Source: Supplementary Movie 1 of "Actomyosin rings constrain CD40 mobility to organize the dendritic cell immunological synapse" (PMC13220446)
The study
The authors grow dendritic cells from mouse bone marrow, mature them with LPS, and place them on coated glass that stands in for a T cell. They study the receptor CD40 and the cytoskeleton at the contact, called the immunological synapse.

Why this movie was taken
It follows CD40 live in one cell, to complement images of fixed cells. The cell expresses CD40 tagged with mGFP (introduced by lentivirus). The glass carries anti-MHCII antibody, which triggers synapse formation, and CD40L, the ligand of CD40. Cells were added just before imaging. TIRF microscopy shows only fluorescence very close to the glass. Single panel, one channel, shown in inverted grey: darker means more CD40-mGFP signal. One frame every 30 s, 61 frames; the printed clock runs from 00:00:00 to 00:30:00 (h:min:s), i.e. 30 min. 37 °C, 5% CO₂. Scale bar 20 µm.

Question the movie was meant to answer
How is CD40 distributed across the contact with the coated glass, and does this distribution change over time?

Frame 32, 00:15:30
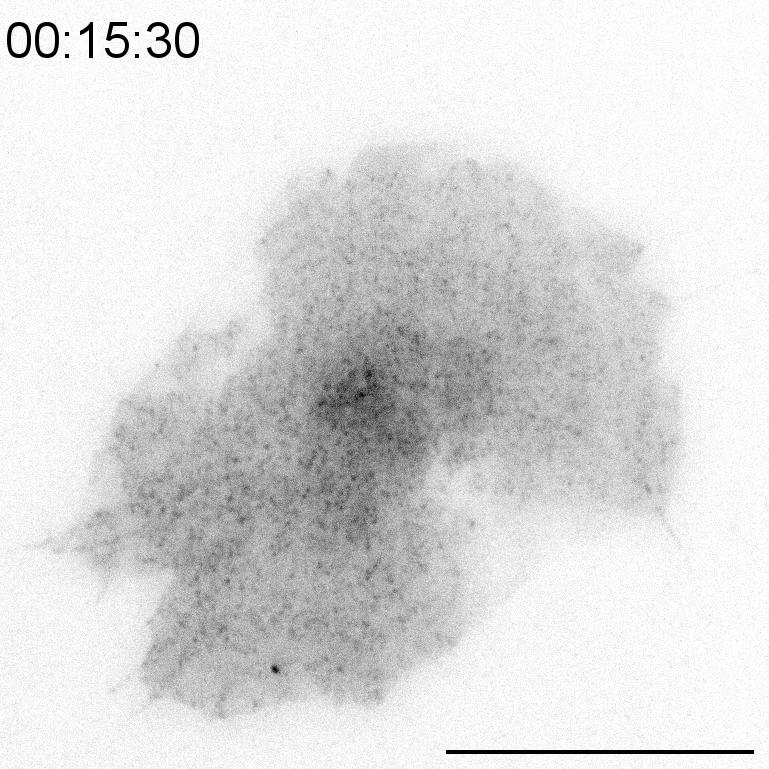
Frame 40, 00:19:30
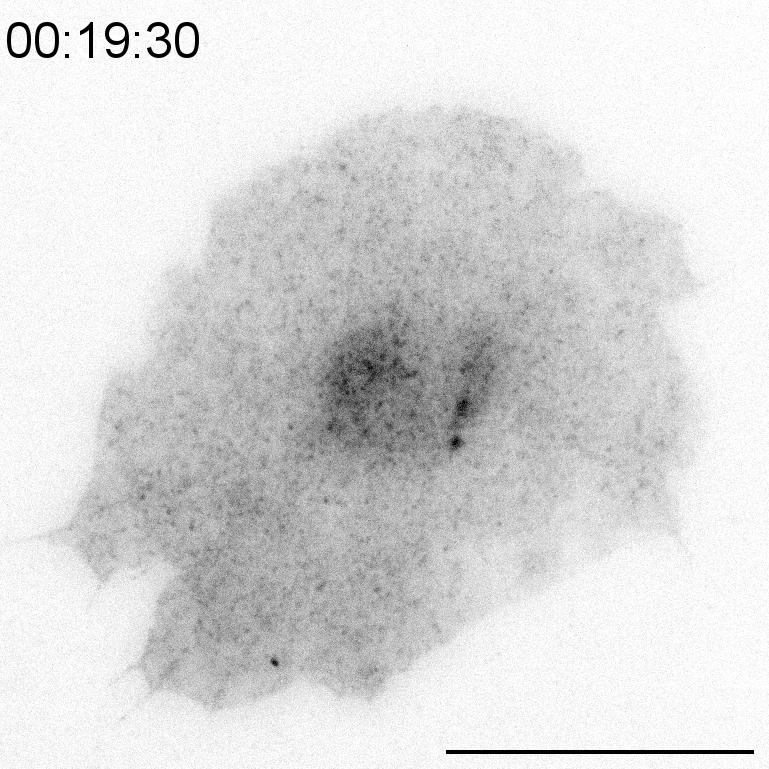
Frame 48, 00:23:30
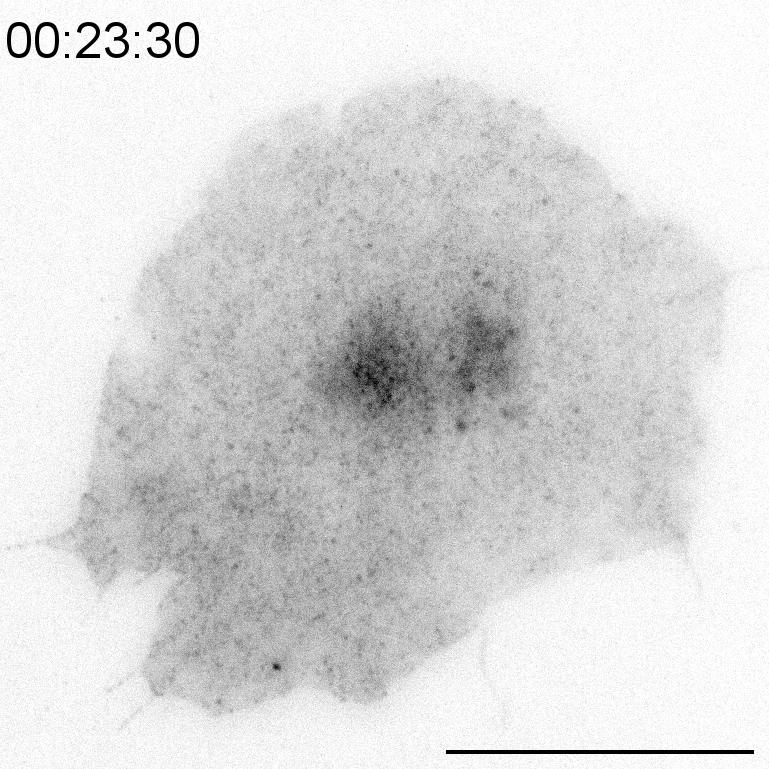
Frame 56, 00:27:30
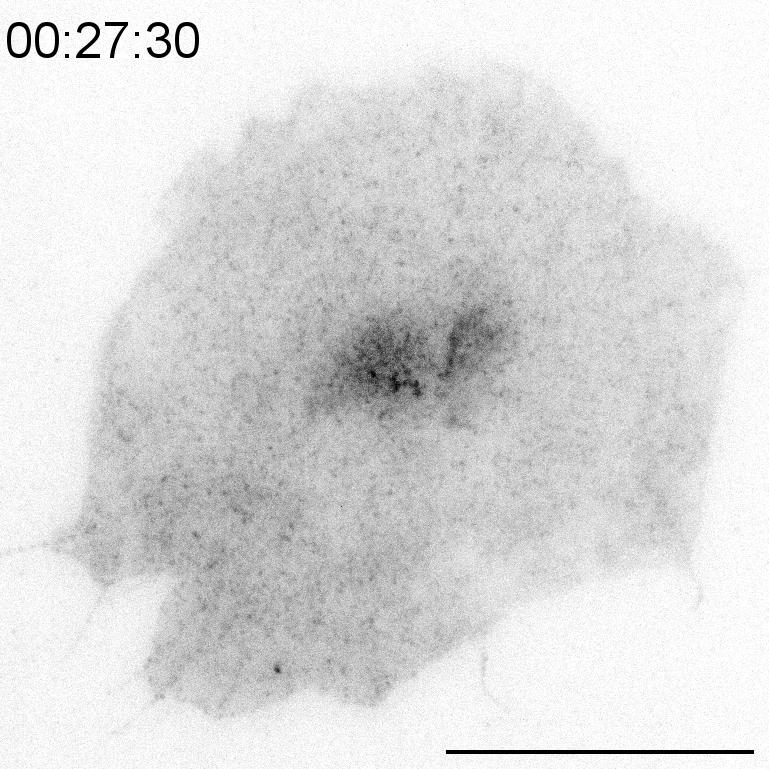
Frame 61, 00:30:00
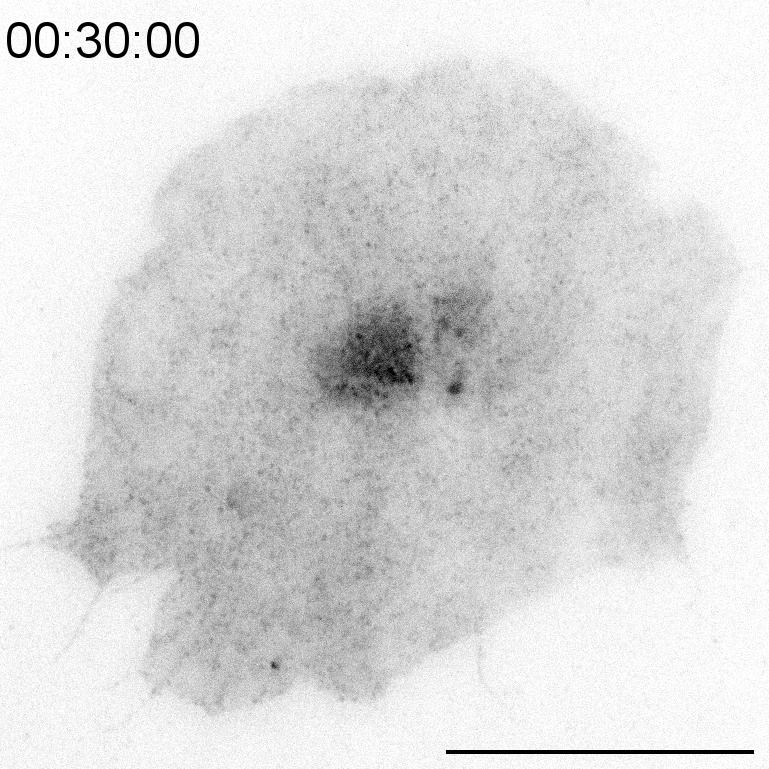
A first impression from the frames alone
One CD40-rich spot travels several micrometres inward while peripheral puncta stay fixed. Seen: compared across all sheets, the spot first lies about 5 µm below the level of the main core (19:30-20:30). It then climbs almost straight toward the mouth of the pale strip, and by 30:00 it sits just beside the core's lower corner. By eye the cumulative shift is about 3.5-4.5 µm in 10 min. It moves in stages: roughly 2-3 µm by 24:30, little change until 28:00, then over 1 µm by 29:00. It is almost lost from TIRF at 26:30-27:30, then reappears on the same path. My notes treated it as nearly fixed because they compared only neighbouring intervals. Inference: a CD40-carrying compartment may move along a cytoskeletal track, or a cluster may be coupled to actin flow, while other CD40 is held by ligand. Established: endosomes can move along microtubules toward the centrosome, and TIRF signal falls when a compartment lifts. Identity across the faded frames is assumed.

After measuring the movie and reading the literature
Bright receptor spot shifts as nearby patch shifts
In one dendritic cell, a bright blob of the receptor CD40 shifts almost 4 micrometres in ten minutes and the broad CD40-rich patch beside it shifts about as far, but most small CD40 dots in that patch do not, so what moves the blob is unknown.

The cause of this motion cannot be tested here: there is no actin, microtubule, height or endosome label, frames are 30 s apart, and there is one spot in one cell.

A dendritic cell spread on CD40L-coated glass gathers CD40 into a core and, from about 19:30, a second domain across a pale strip. A round CD40-rich spot sits at that domain's lower end. The first reader said it travels several micrometres while peripheral puncta stay put, and both parts hold. The spot was located in 22 of 22 frames. The stage jitters by about 1.1 µm, but after registration to peripheral texture the spot still moves 3.74 µm in 10.5 min, averaging 5.9 nm/s, with a pause and two faster episodes of 10-12 nm/s. It fades at 26:00-27:30, yet a weak peak holds the same place, so it is almost surely one object. In the periphery, 123 of 158 tracked puncta are still.

'Inward' is weak: the distance to the cell or core centroid falls by only about 0.8 µm.

Does it travel alone? The evidence is split. With the spot masked, the broad pattern of the neighbouring domain shifts in the same direction at 5.7 nm/s, and kymograph streaks run parallel to it. Yet 28 of 40 small puncta in that strip are still and only 10 move up. The control under-reads, but not enough to hide a common motion. Fine texture also moves less, and the spot's steps correlate only weakly with the domain's (r 0.26, not significant). So a large structure and a broad outline shift while most small CD40 puncta do not.

I give 45% to coupling with a slow rearrangement of the central domain, possibly by the actomyosin the authors describe (inferred); 28% to an independent endosome; 25% to a contact-height or membrane-fold pattern. The spot's width, 0.65-0.78 µm, does not separate them.

None of the 2 comparable CD40 movies shows such a spot, a weak negative because both are bleaching runs and the detector overlaps for one. The paper prints this cell only to 20 min and calls the cluster stable by then; Sup Figs 4 and 6 show fixed cells. The nearest work beyond it is receptor clusters swept by actomyosin arcs in B cells. What remains new is small: in this one cell the 'stable' cluster still changes from 20 to 30 min. Imaging at 1-2 s with actin, microtubule and endosome markers would decide.

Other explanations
1. Independent CD40-carrying endosome, possibly on microtubules, about 28%. For: large round shape, local fading and return at the same place, stop-and-go, weak step correlation with the domain, and mostly still small puncta around it. Against: the broad domain shifts as far in the same direction; mean speed is far below usual motor runs (general knowledge), though 30-s sampling could hide runs and pauses. Untested: no marker.
2. Contact-height or membrane-fold pattern beneath a moving organelle or nucleus, about 25%. For: broad envelope moves while most small puncta do not, motion follows the pale strip, spot and domain appear together at frames 39-40. Against: a compact round spot in nearly every frame. Untested: single-colour TIRF cannot separate height from amount.
3. Identity swap during frames 53-58, about 2%: a weak peak bridges the gap.
4. Stage drift: excluded as cause of the net shift; explains up to 1.1 µm of jitter.

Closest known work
Nearest: PMC13220446 (source, opened): same cell, CD40 centralization, central actin flow 2.93 nm/s, actomyosin rings. Left as new: one untracked spot and a broad domain shift at 20-30 min, after the cluster is called stable.
PMC9142150 (opened, passages): B-cell receptor clusters swept inward by actomyosin arcs at 1.03 µm/min (about 17 nm/s). There single clusters are tracked with arcs; here most small puncta are still and actin is unseen.
PMC5560663 (opened, passages): T-cell receptor microclusters and actomyosin arcs; T-cell side.
PMC10715734 (opened, passages): B cells contract after spreading and clusters merge; here cell area grows (1147 to 1339 µm2).
PMC6616304 (search listing only): endosomal receptor traffic at T-cell synapses, precedent for the vesicle rival.

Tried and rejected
- 'The patch carries its CD40 along as a sheet' (my first wording): narrowed, because 28 of 40 strip puncta were still and fine texture moves less.
- Raw spot-core step correlation 0.87-0.93 as coupling: rejected; the fixed reference spot gives 0.93, so it is shared jitter.
- Global defocus as cause of the fade: rejected.
- First reference-spot window was misplaced; corrected in a check.
- Controls: pattern correlation recovered an imposed 2.70 px/frame as 2.69; punctum tracking recovered only 3.9 of 5.8 nm/s, so it is biased towards still.
- Intensity as CD40 amount: not used, because of display scaling and saturation.

